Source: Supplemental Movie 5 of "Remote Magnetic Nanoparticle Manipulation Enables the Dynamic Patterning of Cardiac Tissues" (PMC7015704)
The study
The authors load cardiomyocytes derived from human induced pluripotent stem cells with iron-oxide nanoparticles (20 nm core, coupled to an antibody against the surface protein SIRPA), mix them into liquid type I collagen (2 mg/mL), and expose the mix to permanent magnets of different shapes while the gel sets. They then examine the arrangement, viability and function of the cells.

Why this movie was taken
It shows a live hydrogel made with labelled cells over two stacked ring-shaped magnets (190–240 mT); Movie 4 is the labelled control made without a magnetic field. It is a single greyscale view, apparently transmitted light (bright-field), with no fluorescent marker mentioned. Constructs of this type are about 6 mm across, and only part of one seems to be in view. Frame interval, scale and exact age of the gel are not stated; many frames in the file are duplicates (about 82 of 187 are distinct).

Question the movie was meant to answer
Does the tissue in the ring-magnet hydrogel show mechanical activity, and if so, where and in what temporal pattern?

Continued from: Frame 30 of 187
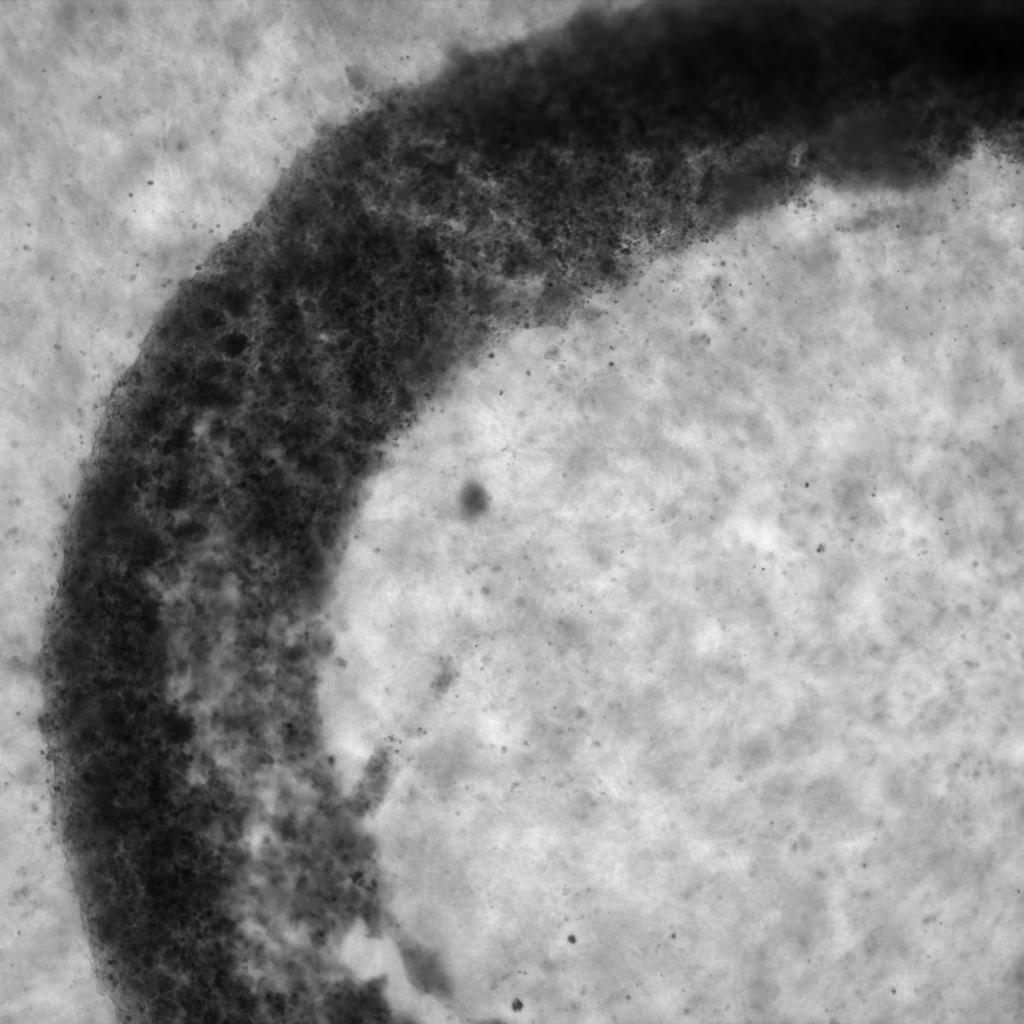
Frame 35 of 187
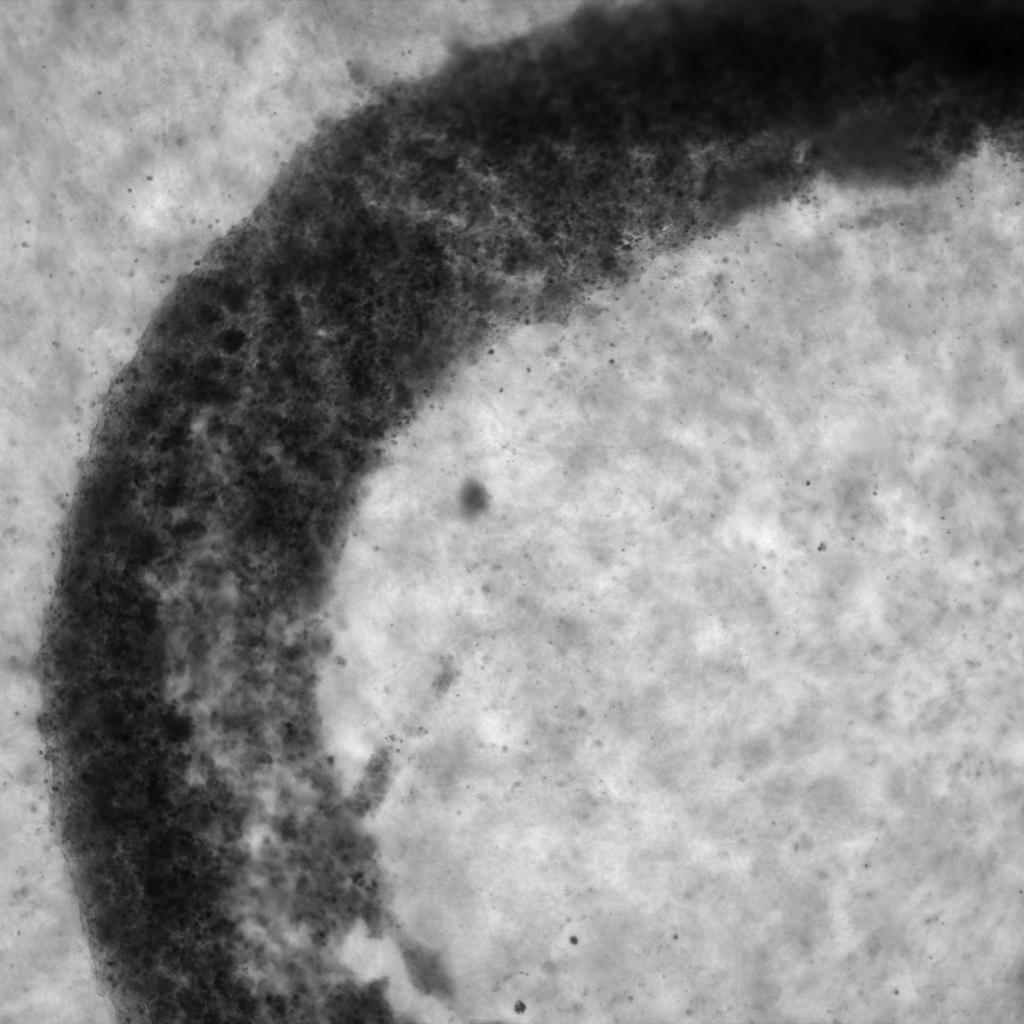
The cardiomyocyte ring relaxes and opens after its third contraction. The shoulder lengthens from its most shortened to its most stretched state and moves outward; the far upper edge and lower arm also move outward, and nearby collagen specks follow. The upper arc leads this lengthening, and by the end it has started to shorten again.

Lengthening is slower than shortening: the shoulder took roughly four frames to contract and takes about six to stretch out again. That asymmetry is expected in heart muscle, where calcium release is fast and its removal by SERCA and the sodium–calcium exchanger is slower, with recoil of tissue and collagen adding to the return. It also supports the choice of the inward stroke as the active one, although a heavy, viscous gel could contribute.

Some visible part of the arc is always lengthening or shortening, so the tissue shows no obvious rest between beats. Either the beats come quickly relative to relaxation, or the impulse is never absent from the ring for long.

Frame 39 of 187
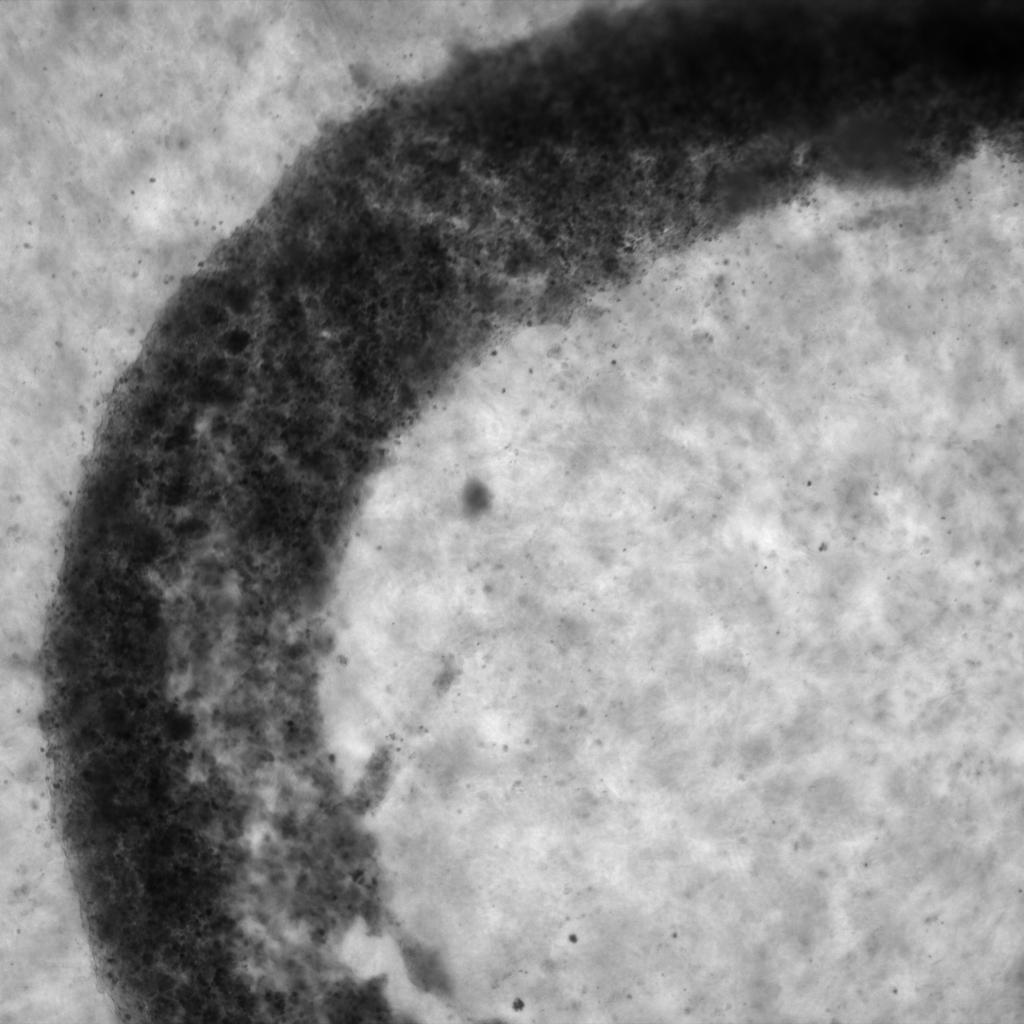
The cardiomyocyte ring contracts in a fourth beat of ordinary size. The shoulder sweeps up the arc, turns, and is drawn toward the lumen as it passes from strongly stretched to strongly shortened. The upper arc is ahead and nears its peak shortening by the end, while the lower arm is first stretched further and only then begins to shorten.

Successive up-arc excursions and inward pulls have been nearly equal, so alternating strong and weak beats, as when the sarcoplasmic reticulum refills incompletely, are not evident. The repeated order also makes two independently firing regions unlikely, since their timing would be expected to slip.

Tissue and gel converge on the lumen, with outer specks following the shoulder and lumen specks shifting less. Converging motion of this kind comes from deformation rather than drift. Calcium or voltage imaging would still be needed to show that an electrical impulse, rather than stretch passed between cells, sets the order.

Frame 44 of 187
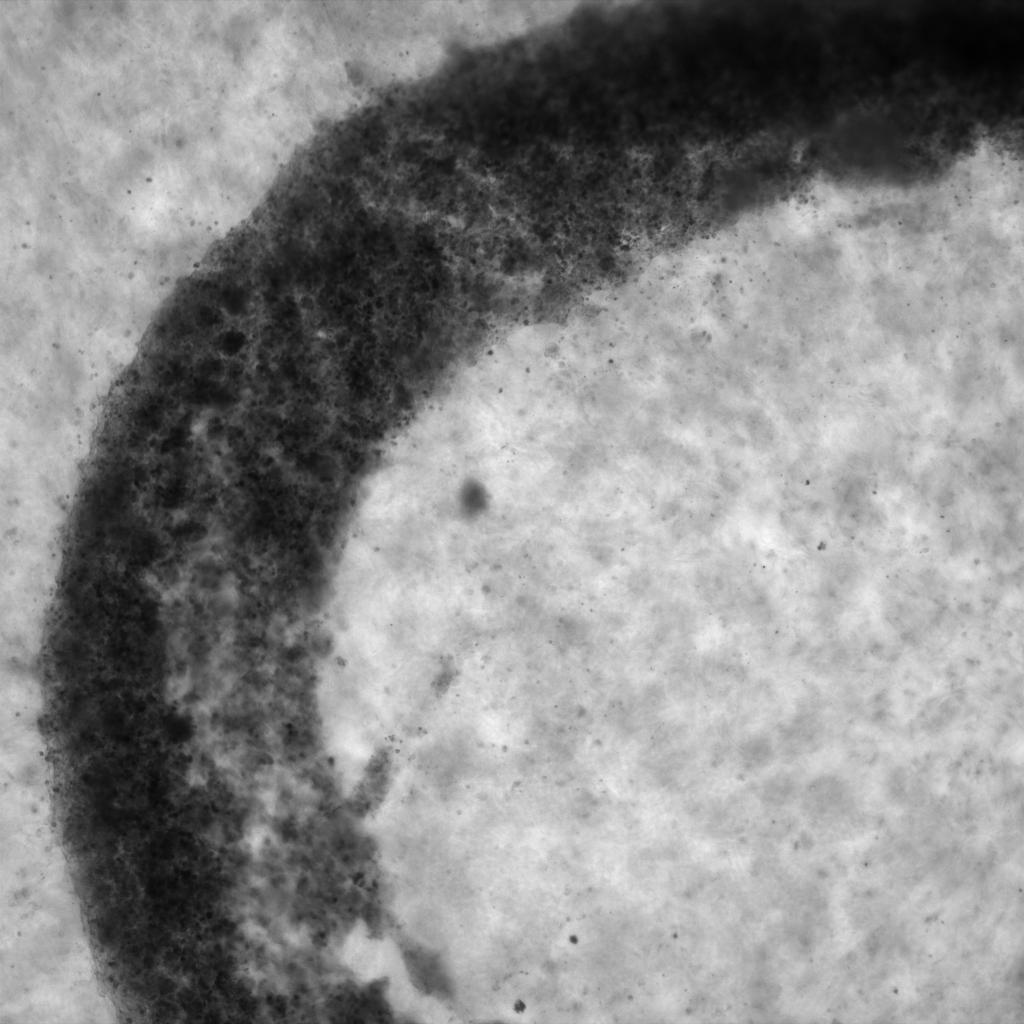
The cardiomyocyte band finishes its fourth contraction and relaxes into the start of the next cycle. The shoulder reaches its greatest shortening and inward position almost at once while sliding down the arc; it then lengthens, turns outward and begins to climb again. The upper arc lets go first and the lower arm reaches its peak shortening about a frame after the shoulder.

The lumen body follows the band and turns round no later than the shoulder does. Over this distance the collagen therefore behaves mainly as an elastic sheet tied to the muscle: it stores some of the work of contraction and gives it back as recoil when calcium falls and cross-bridges release. A slow, viscous gel should have trailed behind.

The fourth contraction peaks at the shoulder about ten and a half frames after the third, as the earlier ones did. Organised, repeated activation is well supported; its source is not in view or cannot be recognised from motion.

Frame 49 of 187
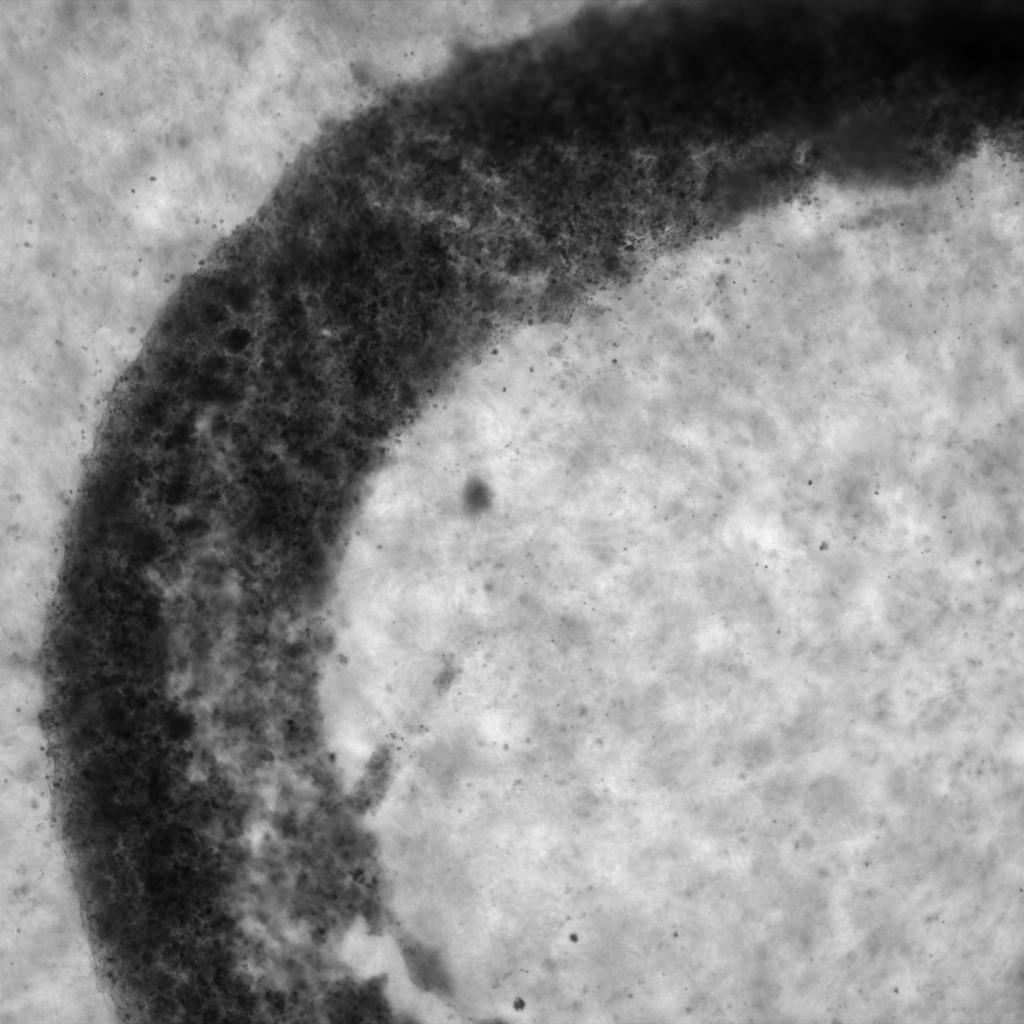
The cardiomyocyte band enters its fifth beat. The shoulder completes its lengthening and outward movement, then sweeps up the arc and starts to shorten and move inward. The upper arc again turns first, the shoulder about a frame later, and the lower arm last, being stretched while the tissue above it is already contracting.

The lower arm is dragged up the arc by more than half the shoulder's distance before it shortens. Late-activated muscle stretched in this way wastes part of the force made upstream, but the stretch may also increase its own later force through length-dependent activation; the movie does not measure force.

Outer specks and lumen travel with the band in graded amounts, so stage drift remains a poor explanation. The beat has the size and timing of those before it. A stable activation sequence, probably conducted along touching cells, now accounts for every stroke without requiring a second kind of contraction.

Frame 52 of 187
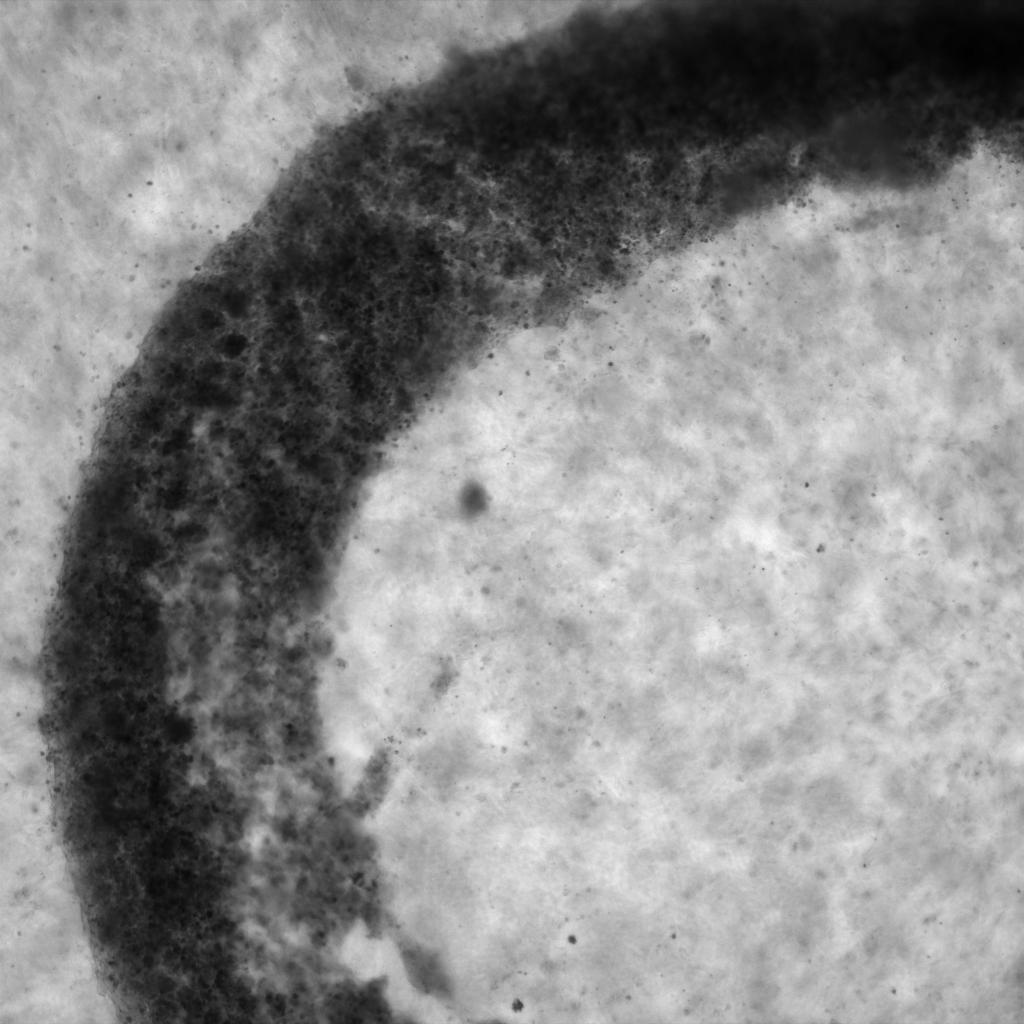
The cardiomyocyte band contracts along the shoulder and lower arm in the main phase of the fifth beat, while the upper arc passes its peak and begins to relax. The shoulder slides quickly down the arc and is pulled inward to its limit as its shortening peaks; the lower arm changes from neutral length to strongly shortened.

Contraction downstream and release upstream both act in the same direction, which probably makes this slide the fastest part of the cycle. In the tissue, calcium would be high in the lower arm at a moment when it is already being cleared near the upper end.

Nearly every part of the view moves the same way here, including the deep lumen, so direction alone would not exclude drift. The band moves much farther than the deep lumen, however, and neighbouring stretches of it change length in opposite senses, which drift cannot produce. The lumen body keeps pace with the shoulder.

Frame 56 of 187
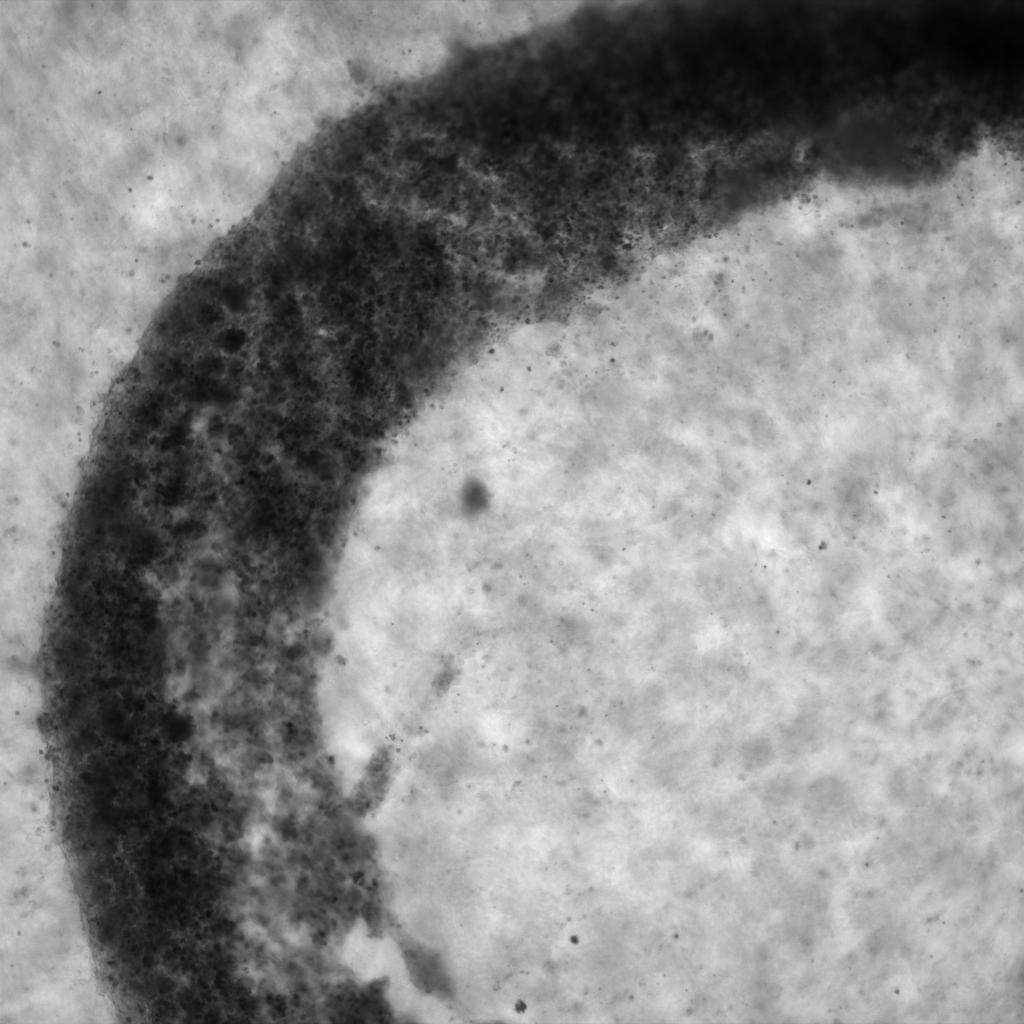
The cardiomyocyte ring relaxes and opens after its fifth contraction, then is pulled up the arc again. The shoulder finishes its downward slide, lengthens by about 1% and moves outward; the lower arm lengthens by almost as much, and the upper arc has already started shortening by the end. The spreading of band and gel is a change of shape, not stage drift.

Calcium removal, cross-bridge release and elastic recoil explain the opening, but the next pull starts before any part of the visible arc has come to rest. Continuous motion of this kind has been seen in other iPSC-cardiomyocyte rings, where an impulse can circulate without a long rest between rounds, while rings without circulating waves beat slowly (PMC7070090). This band might do the same, but a fast pacemaker combined with slow relaxation would look similar from this portion of the ring.

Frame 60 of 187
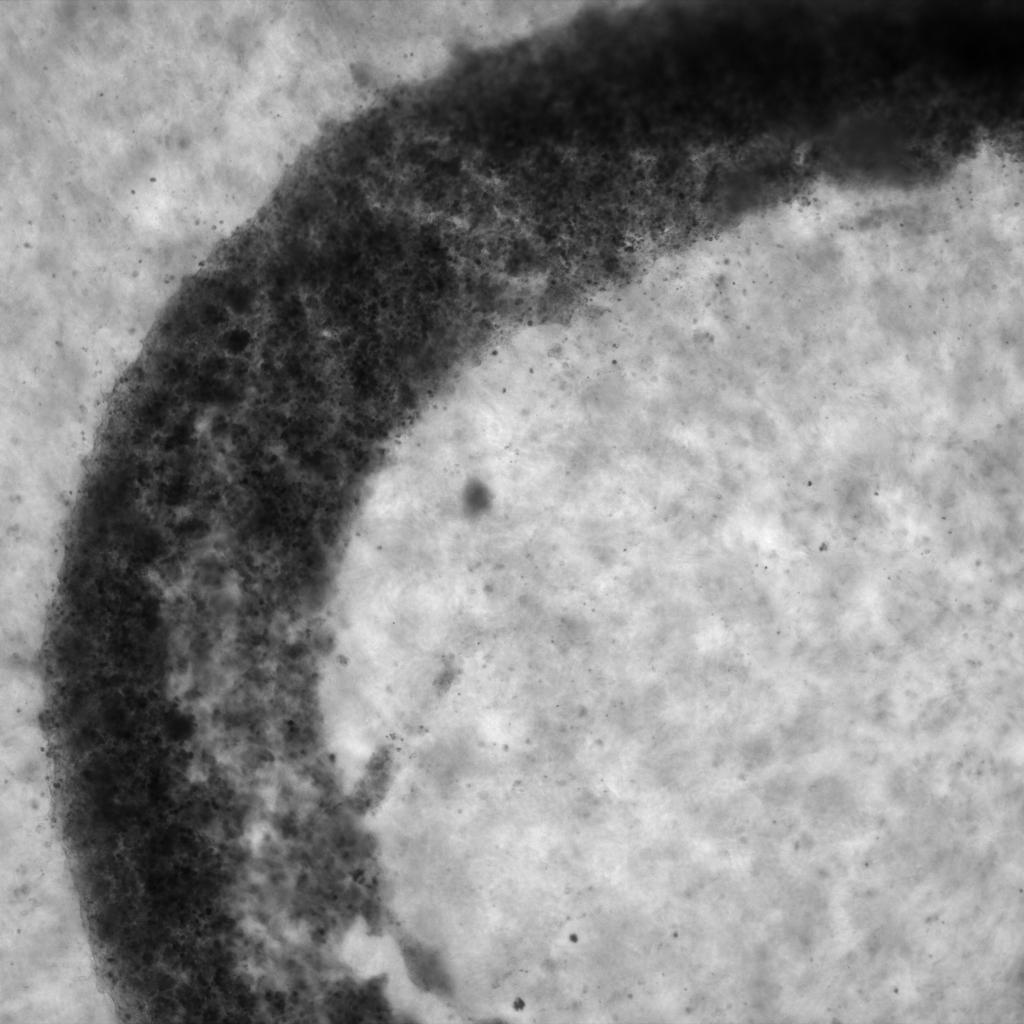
The cardiomyocyte ring contracts in its sixth beat. The shoulder finishes the sweep up the arc, turns, and moves toward the lumen as it goes from its most stretched to clearly shortened. The upper arc is ahead, reaching peak shortening by the end; the lower arm is first stretched a little more and then shortens.

The total up-arc excursion matches earlier beats and so does its timing, about ten to eleven frames after the last. The shoulder's path is a narrow loop: up the arc, inward, down the arc, outward. A loop means that the strokes out and back follow different routes, as expected when different parts of the band pull at different moments. Muscle contracting everywhere at once, against an elastic gel, should move nearly to and fro along one line.

Outer specks trace similar, smaller loops, and the lumen moves less. The travelling contraction therefore explains why the direction of motion changes within a beat.

